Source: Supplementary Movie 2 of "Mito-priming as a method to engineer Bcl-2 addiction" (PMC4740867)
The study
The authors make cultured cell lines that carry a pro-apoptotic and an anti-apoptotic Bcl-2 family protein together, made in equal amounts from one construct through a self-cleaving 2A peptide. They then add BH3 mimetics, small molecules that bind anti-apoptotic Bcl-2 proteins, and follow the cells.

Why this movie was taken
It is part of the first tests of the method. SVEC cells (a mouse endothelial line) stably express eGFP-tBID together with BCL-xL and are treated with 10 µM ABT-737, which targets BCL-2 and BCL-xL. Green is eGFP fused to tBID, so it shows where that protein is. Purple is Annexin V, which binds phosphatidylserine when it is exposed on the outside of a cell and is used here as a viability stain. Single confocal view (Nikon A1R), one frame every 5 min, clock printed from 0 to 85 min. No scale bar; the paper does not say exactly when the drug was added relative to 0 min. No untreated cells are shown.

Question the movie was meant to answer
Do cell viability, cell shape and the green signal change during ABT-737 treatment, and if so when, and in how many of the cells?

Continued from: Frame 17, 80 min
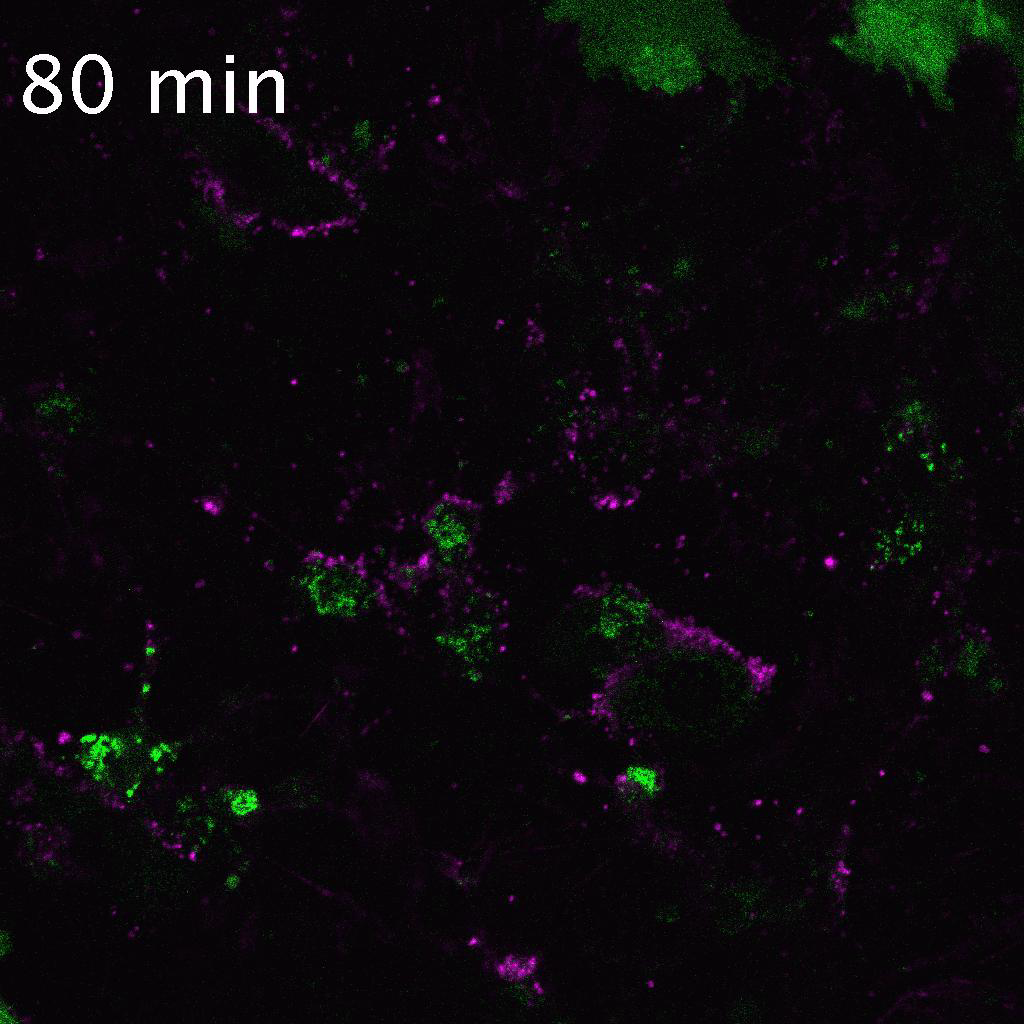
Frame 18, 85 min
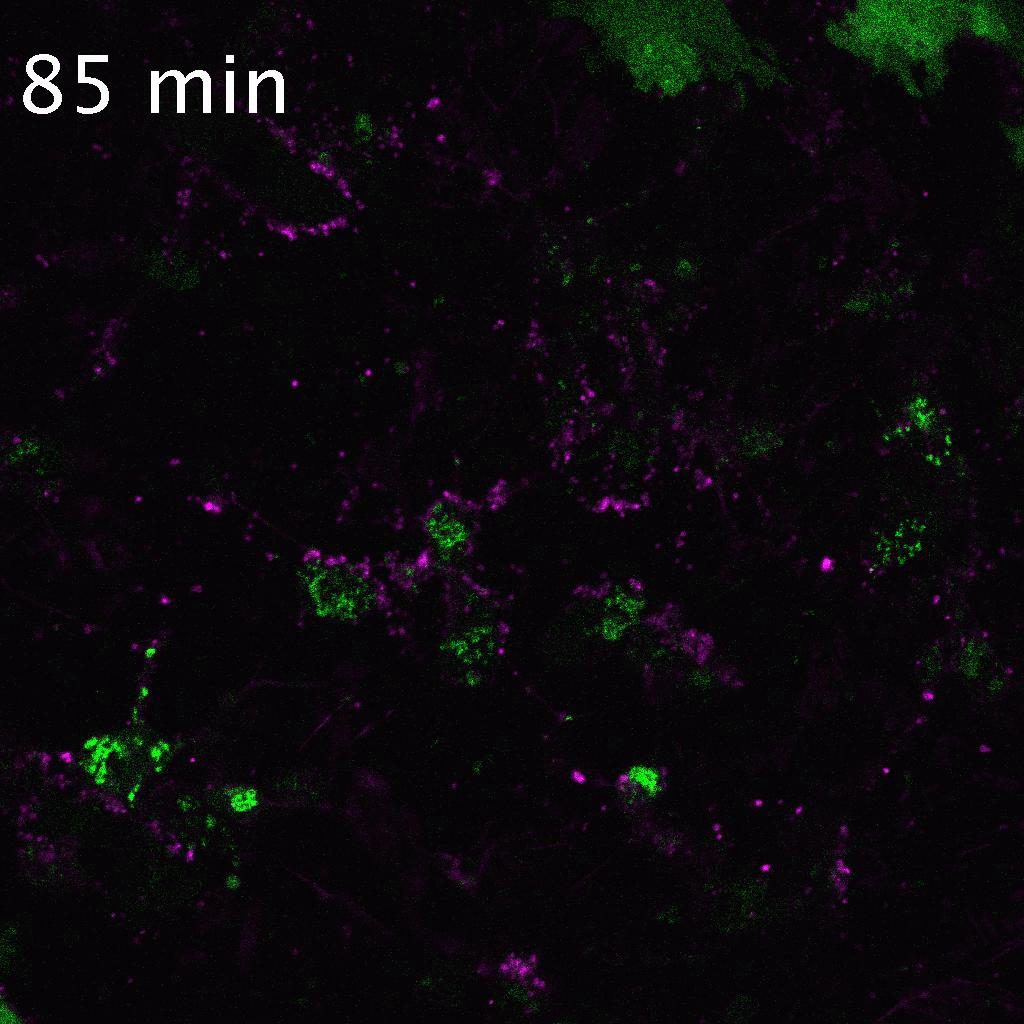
The large dim central cell now completes its death: the upper margin it began pulling in at 80 min was the start of execution, and within five minutes its oval outline and faint eGFP around the nucleus give way to Annexin V-rich clumps and small eGFP patches. Membrane already bearing Annexin V is gathered into those clumps, so contraction alone could concentrate the label, although new phosphatidylserine exposure probably contributes. Once it starts, collapse in this late cell takes about two frames, much as in the early ones, so late death here reflects a later trigger, presumably BAX/BAK permeabilisation, rather than slower execution. Its low tBID may explain the delay, but other equally dim cells died early.

The touching pair's survivor keeps a sharp outline. The Annexin V along one side thins as the faint remnant of its dead partner moves away with part of the label, so that line belonged at least partly to the dead cell. Older remnants keep granular eGFP-tBID.

The diffuse-eGFP cells stay attached and reshape their edges, the first pulling back one margin; they outlast the others, whether or not that is because they lack mitochondrial tBID. Almost every cell with clear mitochondrial tBID has now collapsed, but without untreated cells the movie cannot assign all this death to ABT-737.

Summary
These endothelial cells live while BCL-xL restrains tBID and the BAX/BAK pores it can trigger. ABT-737 fills BCL-xL's groove, which should free these activators, permeabilise mitochondria and start caspases; the movie shows only tBID location, cell form and Annexin V. From 0 to 20 min cells stay spread with eGFP-tBID on mitochondria, while Annexin V puncta build up along their borders. The first two cells go by 25 min, as mitochondria in some others shorten or clump. Most of the lower monolayer collapses by 30 min, the brightest cell by 35 min, most of the upper field by 40 min, and a few very dim cells between 65 and 85 min. Most collapses take one or two frames whenever they start, so cells seem to differ more in trigger time than in execution speed. Remnants keep granular eGFP-tBID. Diffuse-eGFP cells at the field edges outlast the rest; one shrinks briefly and develops surface lobes at 40 to 50 min, then spreads again.

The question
Largely answered for shape. Of about 35 cells discernible at 20 min, roughly 2 have collapsed by 25 min, 13 by 30, 20 by 35, 31 by 50 and 34 by 85 (compare 20, 30, 35, 50 and 85 min). Counts are approximate because many cells are dim and may leave the section. Initial eGFP-tBID predicts collapse time only weakly: the last cells are all very dim, but equally dim cells die by 35 min. eGFP-tBID goes from mitochondrial networks to clumps, with shorter pieces first in some cells, without clear release into cytosol. Viability is less clear: Annexin V rises along borders before collapse, lines most of the outline of a few still-spread cells, and never fills in whole remnants, so death is inferred mainly from irreversible collapse. The paper's companion movies of the same line and drug support apoptosis: SMAC leaves mitochondria about 10 min before cells contract, while tBID stays, and in the SYTOX film cells round over the first hour or two but admit the dye only from about 5 h. Without untreated cells or a known drug time, neither cause nor drug-to-death delay is established here.

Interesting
Diffuse-eGFP cells persist and spread into vacated ground to 85 min. They may lack functional mitochondrial tBID, through cleavage or a rearranged construct. They are not yet clean controls: a similar bright, diffuse cell in the SMAC movie blebs from the start. Persistence is clear, the cause a guess. Sort them, blot for eGFP-tBID and BCL-xL, and re-treat.

Mitochondria shorten or clump about 5 min before collapse in three bright cells, but not detectably in another. This could be fission linked to BAX/BAK activation; in other cells fragmentation follows completed BAX recruitment (PMC6851089). The order is moderately sure, but rounding could mimic it. Image faster in z-stacks with cytochrome c and caspase reporters, with caspase or DRP1 inhibited.

Annexin V puncta line cell borders 10 to 20 min before most collapses, including around cells with little eGFP. They could be early, local phosphatidylserine exposure or label accumulating on membrane fragments. The rise is sure, its meaning is not. Test untreated cells, calcium-free medium, caspase inhibition and a second phosphatidylserine probe.

